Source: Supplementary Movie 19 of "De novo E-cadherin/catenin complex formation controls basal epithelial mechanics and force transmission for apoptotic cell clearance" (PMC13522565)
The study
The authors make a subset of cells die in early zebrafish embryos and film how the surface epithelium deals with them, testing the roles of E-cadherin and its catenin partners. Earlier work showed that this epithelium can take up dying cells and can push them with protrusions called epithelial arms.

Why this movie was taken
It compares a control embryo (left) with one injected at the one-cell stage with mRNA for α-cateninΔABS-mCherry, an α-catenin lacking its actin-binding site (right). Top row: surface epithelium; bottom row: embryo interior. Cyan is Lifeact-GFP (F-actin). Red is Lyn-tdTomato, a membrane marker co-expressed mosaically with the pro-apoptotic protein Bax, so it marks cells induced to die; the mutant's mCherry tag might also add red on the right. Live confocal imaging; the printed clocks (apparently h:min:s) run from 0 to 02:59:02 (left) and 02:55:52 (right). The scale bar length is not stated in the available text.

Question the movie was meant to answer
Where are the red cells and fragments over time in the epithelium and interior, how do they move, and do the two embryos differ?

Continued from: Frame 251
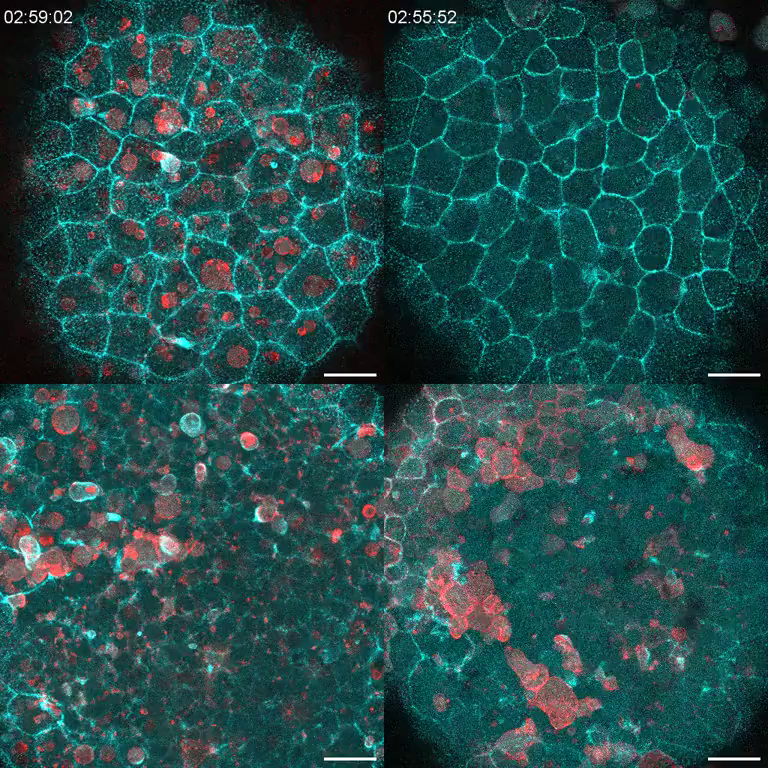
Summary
The enveloping layer covers the deep cells and appears to clear dying neighbours while staying sealed. In the control, Bax-expressing cells start in large interior clusters at 0:00, with a few fragments already free. They break into smaller groups by 0:55, are dispersed by 1:28, and mostly form fine debris by 2:11, although one group persists to 2:59. Lyn-tdTomato bodies gather within epithelial outlines from about 0:36; roughly 30 are countable at 0:58, 80 at 1:32 and 130 by the end. Late large bodies gain and lose Lifeact coats. Because one coat wanders around its body (2:44–2:54) and another returns (2:51), these are not simply closing phagocytic cups. F-actin junctions remain continuous.

In the α-cateninΔABS embryo, junctions also persist and sharpen by 0:58. Dying cells brighten, bleb and some fragment, but many stay large and regroup into clusters and chains through 2:55. The central epithelium shows only a few small bodies; the clearest appears by 1:08 and fades after 2:10. The mutant protein probably competes with endogenous α-catenin, weakening actin coupling without abolishing cohesion.

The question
Partly answered. The location difference is clear: control debris moves from interior clusters (0:00) into dispersed interior pieces and many epithelial cells (1:28, 2:36, 2:59), whereas mutant red material stays inside, largely in grouped cells, beneath a nearly debris-free epithelium (0:58, 2:55). This fits impaired uptake when α-catenin cannot bind actin.

Movement is less clear. Control pieces spread widely; mutant cells mostly regroup and drift. The best pushing candidate is a control body that travels about two and a half diameters at 2:49–2:59 with Lifeact mainly behind it and a trailing strand at 2:54, but no arm is traced to an epithelial cell. One embryo per condition, different starting loads and fewer mutant fragments leave slower death possible.

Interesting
Mutant dying cells stay whole longer, while their label is still building up. Later Bax expression is the simplest reason. In another movie of this study, an α-catenin morpholino embryo does fill with interior fragments by 1:39, so losing α-catenin need not block fragmentation. Test: match Bax levels and stage, add a caspase reporter, and restrict the mutant to the epithelium.

Control bodies inside epithelial outlines deform and circle with moving actin caps. Either swallowed pieces are still contractile, or the host repeatedly assembles actin on closed phagosomes, as reported in macrophages (PMC2920849). Uptake before death is complete would be notable. My confidence is moderate for the behaviour and low for whose actin it is. Test: express Lifeact in the epithelium only, with phagosome-membrane and acidification markers.

At the mutant's edge, a weakly labelled cell and two small Lyn-labelled neighbours shrink together into an actin-rich rosette between 1:49 and 2:06. Loss of these cells would mean the epithelium retains contractile force while uptake is poor, so the two may need different amounts of α-catenin–actin coupling. My confidence is low: one event, no expelled cell seen. Test: image side views with a myosin reporter across mutant doses.

